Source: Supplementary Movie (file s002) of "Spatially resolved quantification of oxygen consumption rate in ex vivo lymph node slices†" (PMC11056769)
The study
The authors place 300 µm slices of lymph node from naïve C57BL/6 mice on an oxygen-sensing glass slide in a sealed, heated (37 °C) perfusion chamber, and image local oxygen over time to measure how fast the tissue uses it.

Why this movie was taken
It appears to belong to the time-course experiments. The file has no descriptive caption; the condition is most likely live tissue imaged after the flow of oxygen-bubbled PBS was stopped, but this is inferred. Single panel, two-colour overlay. Magenta: B220-Alexa Fluor 647, marking B cell follicles and, more weakly, sinuses; the authors treat B220-negative areas inside the tissue as T cell zones. Cyan: phosphorescence of the PdTFPP sensor film under the slice, quenched by oxygen, so brighter means less oxygen. Widefield imaging, 5X objective, one frame every 5 s for 5 min (printed clock 00:00 to 05:00). Scale bar 200 µm.

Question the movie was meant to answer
Does the oxygen signal change during the recording, and if so when, where and how evenly across the tissue?

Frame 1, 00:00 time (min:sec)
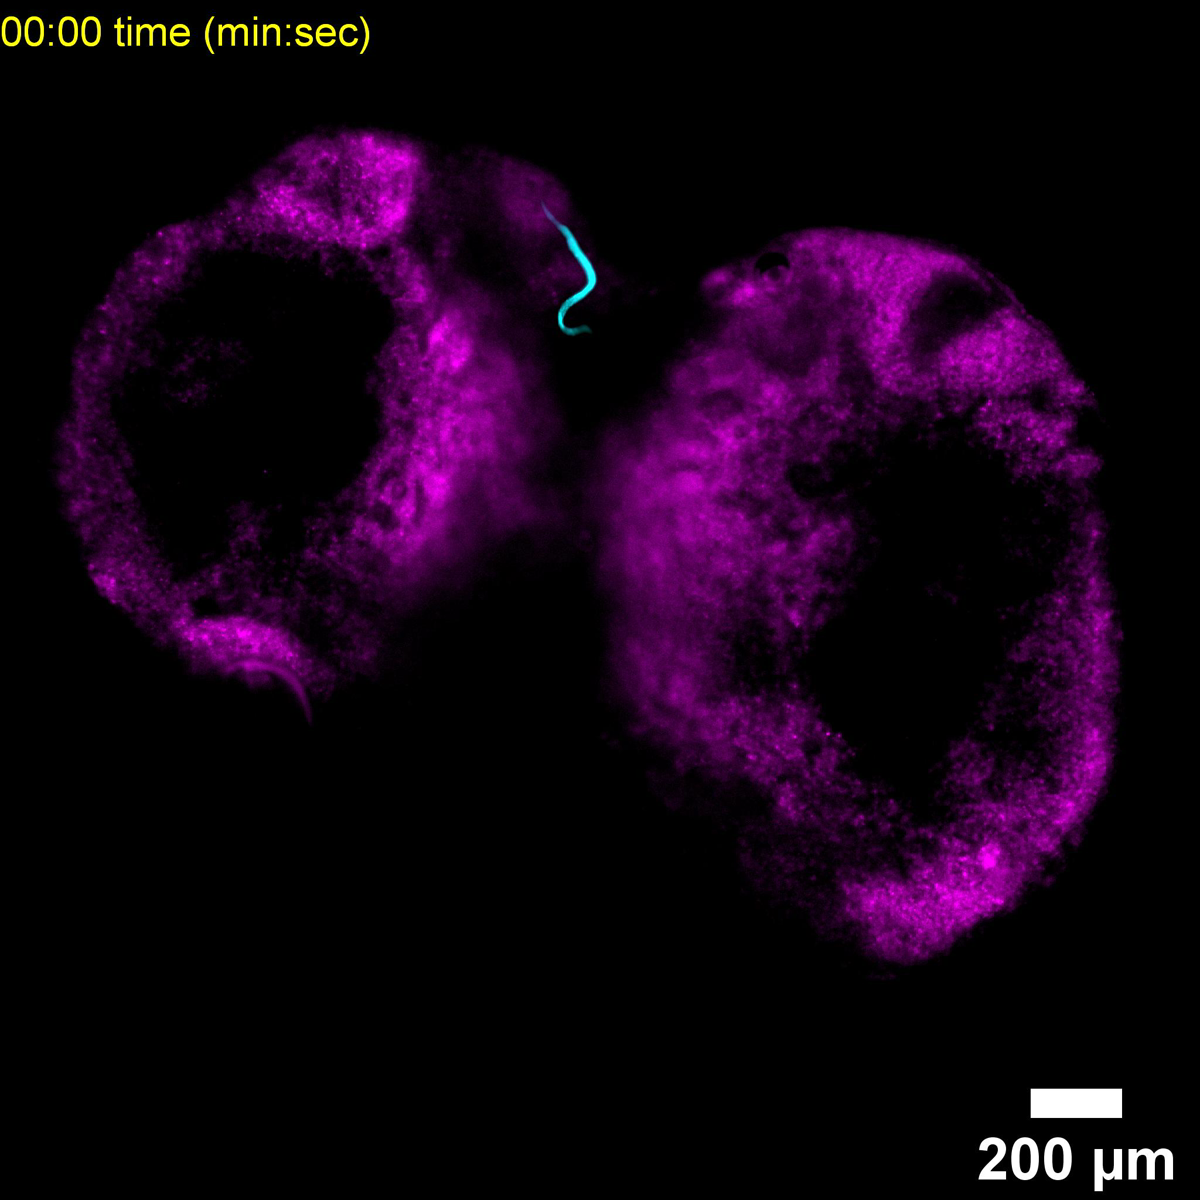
Two cross-sections of resting mouse lymph node, or two lobes of one, lie on the oxygen sensor. B cells, marked by B220, form a rim around each, with denser patches along the outer edge that are probably follicles. The weaker, mottled signal on the sides facing each other may be sinuses or medullary tissue. The large B220-negative centres are read as T cell zones; they are packed with cells this antibody does not label, so they are not empty.

In the animal, blood vessels supply these lymphocytes with oxygen, which mitochondria use to make ATP. Slicing ends blood flow, so oxygen must diffuse in from the surrounding medium. The sensor lies beneath the 300 µm slice and reports the balance between that supply and respiration. If flow has been stopped, as seems likely, respiration should draw down the trapped oxygen and sensor phosphorescence should rise. The test is whether B and T cell regions do this at the same pace.

At 00:00 neither section shows sensor signal above the displayed background, consistent with well-oxygenated tissue before measurable depletion. This does not show that the cells are idle, since steady supply can hide steady consumption. The lone bright thread is probably a fibre or sensor defect, not a hypoxic structure.

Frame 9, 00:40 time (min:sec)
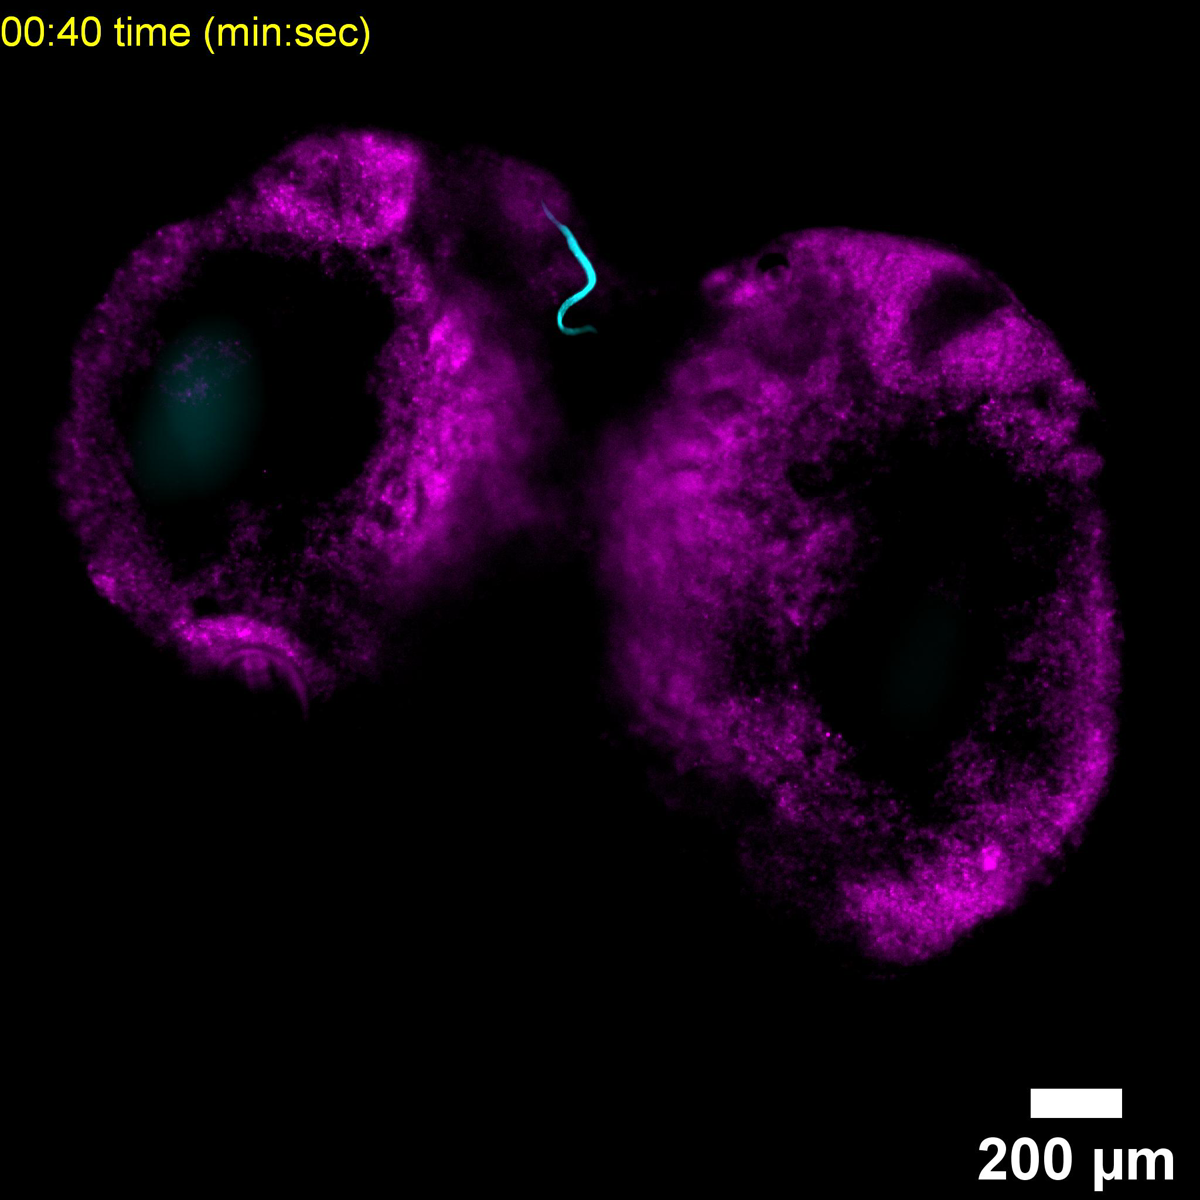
T cell zone tissue is now using oxygen faster than diffusion replaces it, and the first measurable depletion lies inside the B220-negative core of the smaller section. Sensor phosphorescence is absent there through 00:25, barely visible at 00:30, then brighter and wider through 00:40, when a much fainter patch appears in the larger section's core. The B220 pattern around both cores holds still, so oxygen is changing rather than the tissue shifting. This supports stopped flow. Only the smaller section's lower edge changes shape, around a round outline that is probably a trapped gas bubble.

The half-minute lag need not mean that respiration started late: quenching makes the sensor respond most steeply at low oxygen, and the display cutoff probably hides the earlier fall.

Interior cells lie far from oxygenated medium at the section's edge, which favours depletion here. Yet the patch sits off-centre, toward the outer B cell rim, so local thickness, sensor contact, cell density or respiration rate probably contributes. Its soft border fits lateral oxygen diffusion. Early onset alone does not show that T cells respire faster than B cells.

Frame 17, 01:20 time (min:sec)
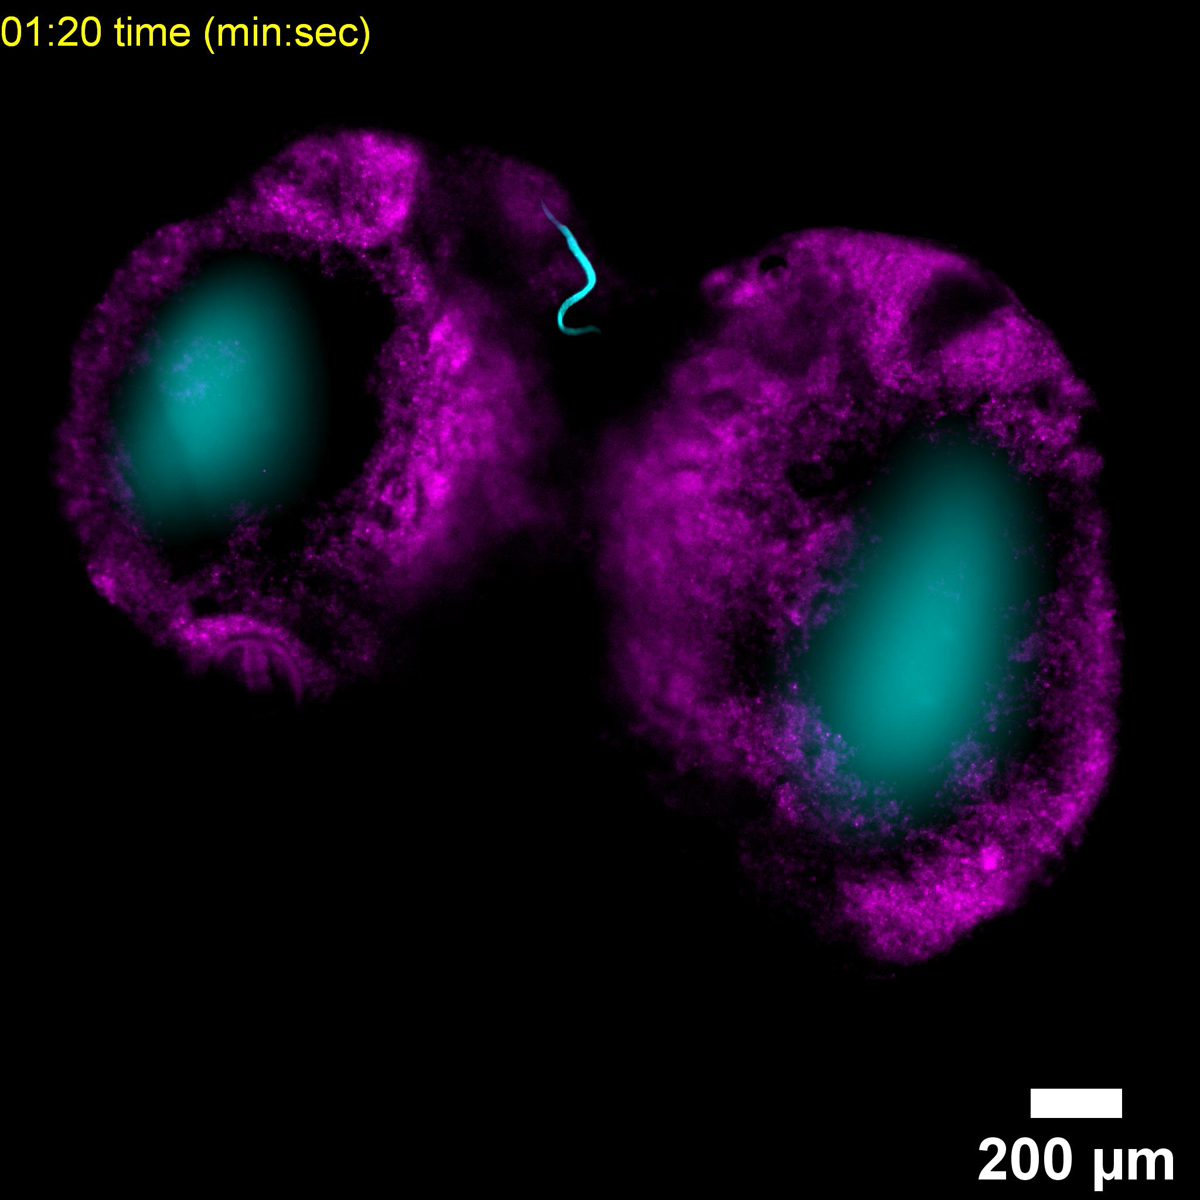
Both sections are now depleting oxygen, with respiration in their interiors still outrunning diffusion from the edges. The larger section showed depletion later, yet its core brightened faster and by 01:20 about matches the smaller one. Its cells need not have sped up respiration: phosphorescence climbs steeply as oxygen, the quencher, becomes scarce. Its later onset may reflect more starting oxygen, different thickness or different sensor contact.

The depleted zones do not follow the lymphocyte compartments exactly. In the larger section depletion reaches B220-positive tissue at the core's lower margin, while in the smaller section the B220-negative tissue toward the neighbouring section stays below the display cutoff. Oxygen typically diffuses a few hundred micrometres through tissue in 40 s, so neighbouring B and T cell regions probably draw on a shared pool. The outer rims stay dark, consistent with resupply from trapped medium, so their B cells may be respiring too. Distance from the edge, as well as cell type, probably shapes this pattern.

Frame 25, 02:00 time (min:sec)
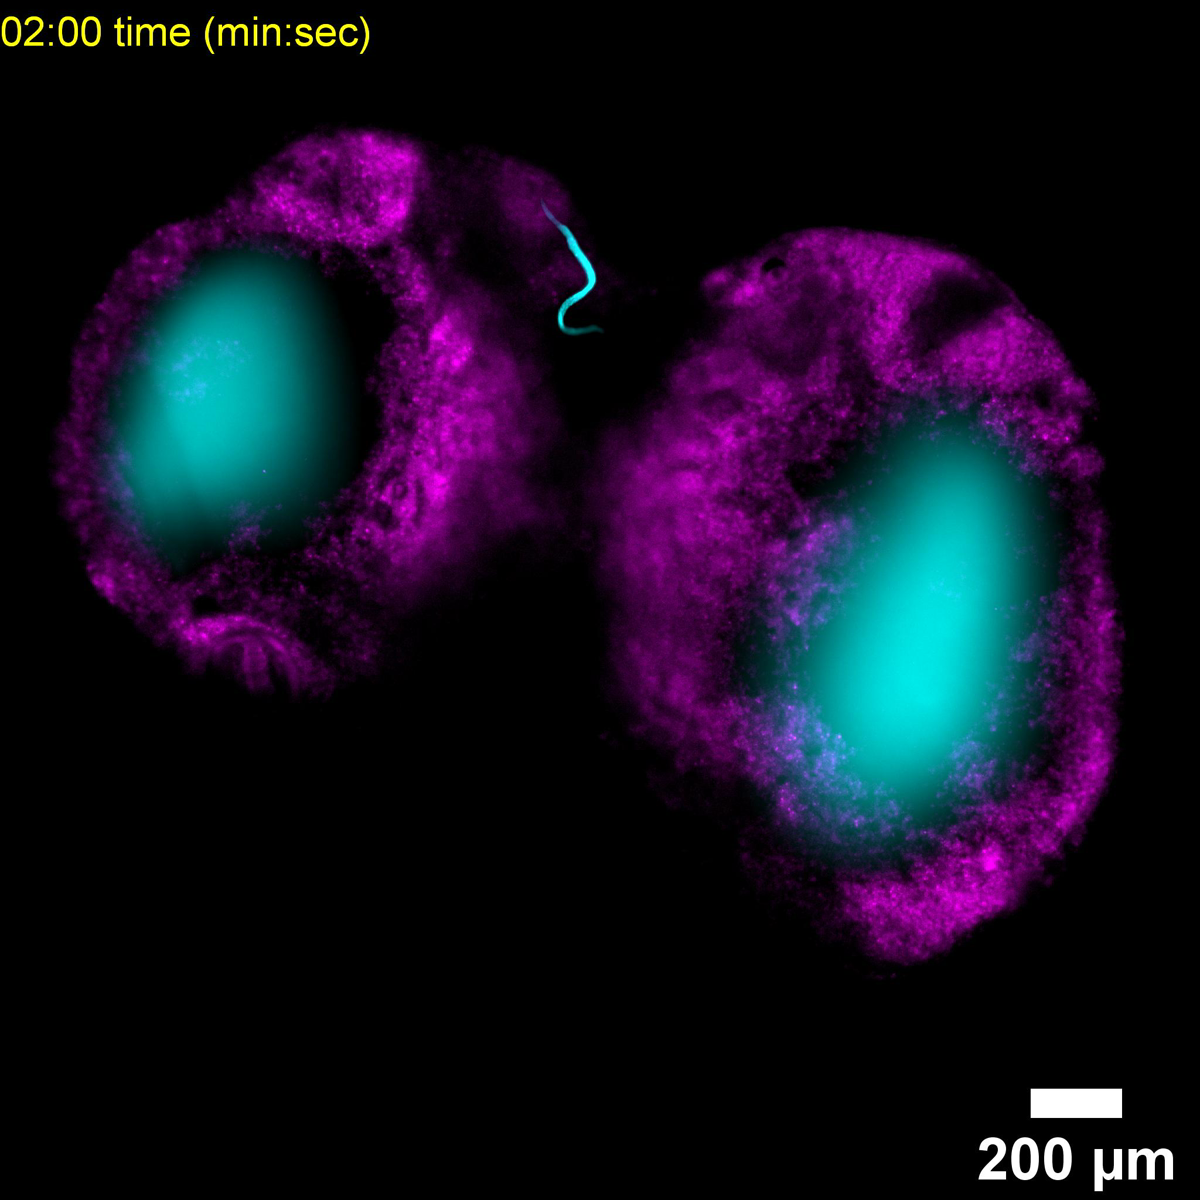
Respiration in the larger section's core keeps outrunning oxygen supply, so its depletion has overtaken the smaller section's. From 01:20 to 02:00 the peak sensor phosphorescence rises by about half in the larger core but only a quarter in the smaller one. The smaller section's slowdown is confined to the spot that depleted first; toward the middle of the same core, signal nearly doubles, so cells there are still losing oxygen quickly. At the early spot two explanations can hold together: oxygen may be so low that little quenching is left to lose, and a steeper gradient may be bringing oxygen in nearly as fast as cells use it. Its lower peak does not exclude near-exhaustion, because the film or its illumination may vary between sites.

Depletion also spreads outward, over about 0.23 to 0.32 mm² in the smaller section and 0.43 to 0.61 mm² in the larger. In the smaller section it advances into the B220-negative tissue facing the neighbour that was previously dark, and in the larger one it strengthens beneath B220-positive tissue on the inner and lower margins. These B cells may be consuming oxygen themselves, losing it to the depleted core, or both. Most of the outer rim still shows no signal, which supports continued resupply from the edge.

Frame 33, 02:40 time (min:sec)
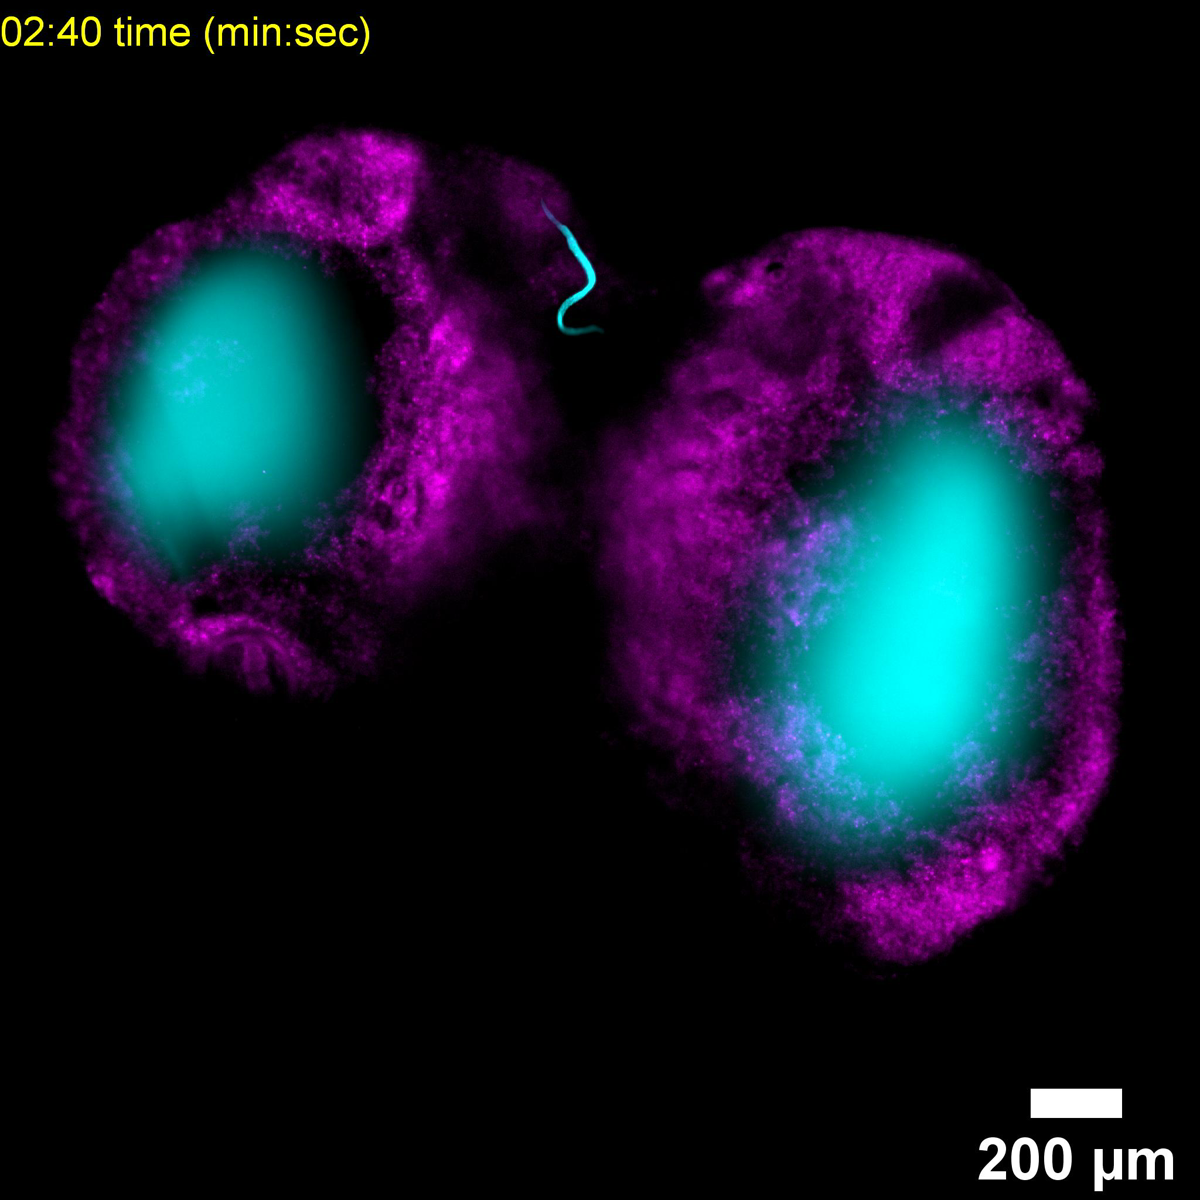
Both sections keep drawing oxygen down, but the visible change is slowing in the places that depleted first and is now mainly outward. The smaller section's earliest spot gains only about 6% between 02:00 and 02:40, while the middle of its core gains a third and the tissue facing the neighbour about 70%. Signal still slopes down across the core toward the neighbour, so oxygen has not become uniform there. Near-exhaustion is plausible at the outer side: in polystyrene films PdTFPP's lifetime rises about 36-fold from 21% oxygen to none [PMC6021951], so little further brightening remains once oxygen is almost gone. This does not exclude a balance with supply, since a respiring rim can use incoming oxygen and leave a nearly oxygen-free interior.

The larger core brightens until, at 02:40, its centre reaches the display maximum, so further depletion there could be hidden. Its margins still gain signal beneath B220-positive tissue on the inner and lower sides, and depletion is also entering B220-positive tissue around the smaller core. As oxygen runs out, mitochondrial respiration must slow to match diffusive supply; the cells probably lean more on glycolysis, which this movie cannot show. Most of the outer rim remains below the display cutoff.

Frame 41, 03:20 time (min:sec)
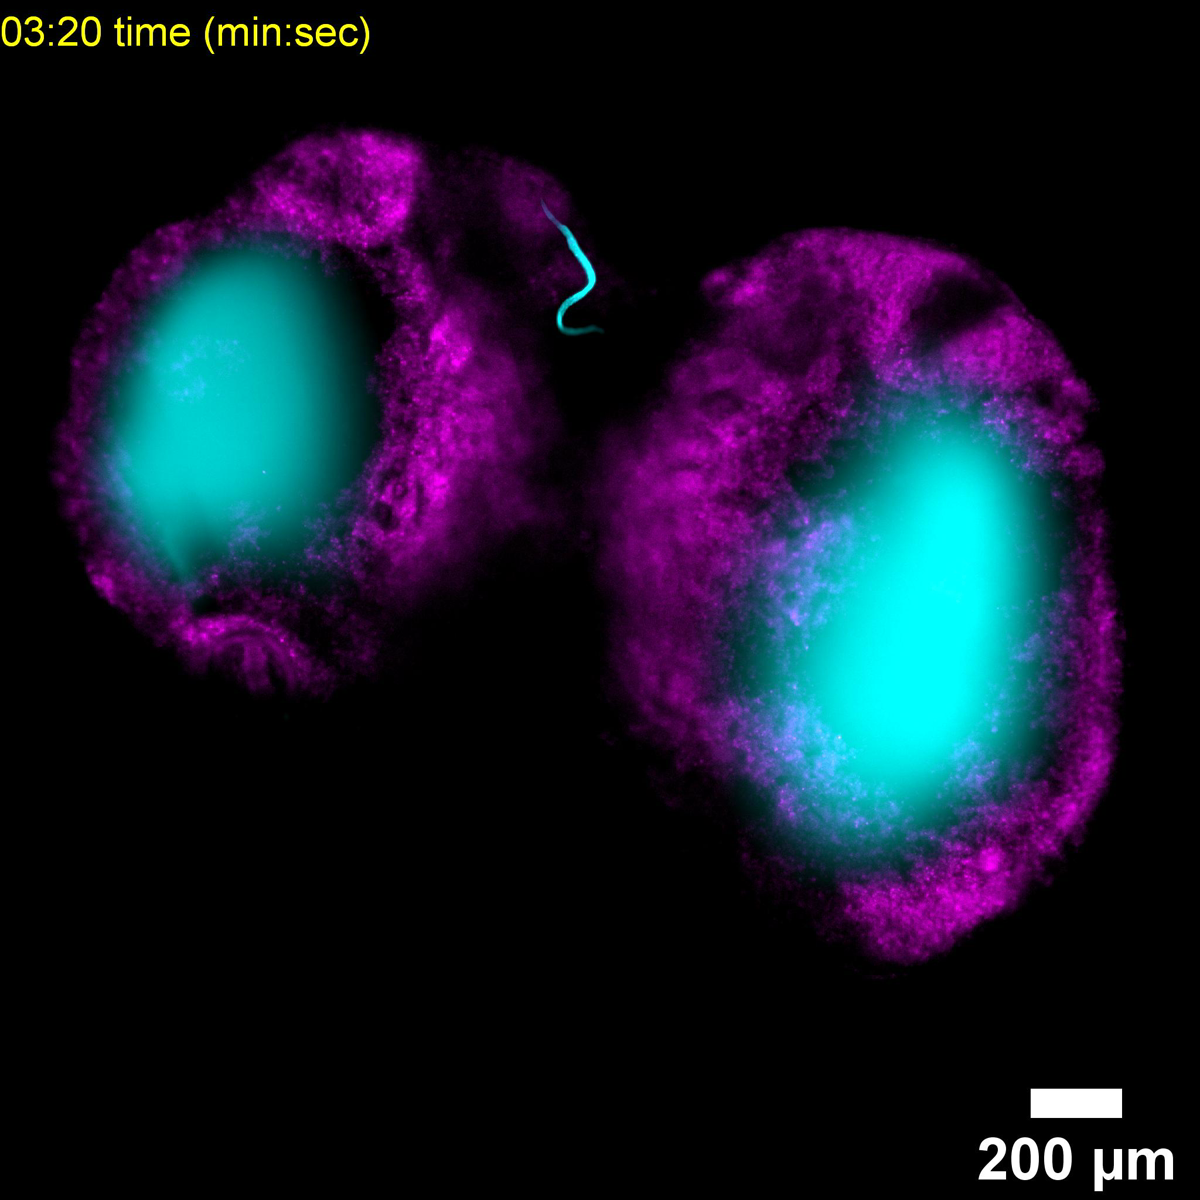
The tissue is settling toward a state in which oxygen is used mainly where it enters, around the depleted cores. The outer part of the smaller section's core has become a fairly even plateau whose peak gains only about 2%, which fits near-exhaustion at the sensor-facing side. Oxygen is still falling around it: signal rises by more than half at the core's lower end and by about a third toward the neighbour, and the depleted area grows about 15%, from 0.39 to 0.45 mm², reaching further into B220-positive tissue. The larger core also still gains signal, but by 03:20 its central 0.09 mm² has reached the display maximum, so its flat look cannot be taken as uniform oxygen.

Around that core, signal rises beneath B220-positive tissue on the inner and lower margins, so B cell-containing regions are still losing oxygen. The spread is slower than before, probably because a shrinking oxygenated rim steepens the gradient and speeds inward diffusion; respiring rim cells would intercept much of this oxygen before it reaches the core. Most of the outer rim stays below the cutoff. These late changes therefore reflect supply as much as respiratory capacity, making the earlier decline better for comparing B and T cell zones.

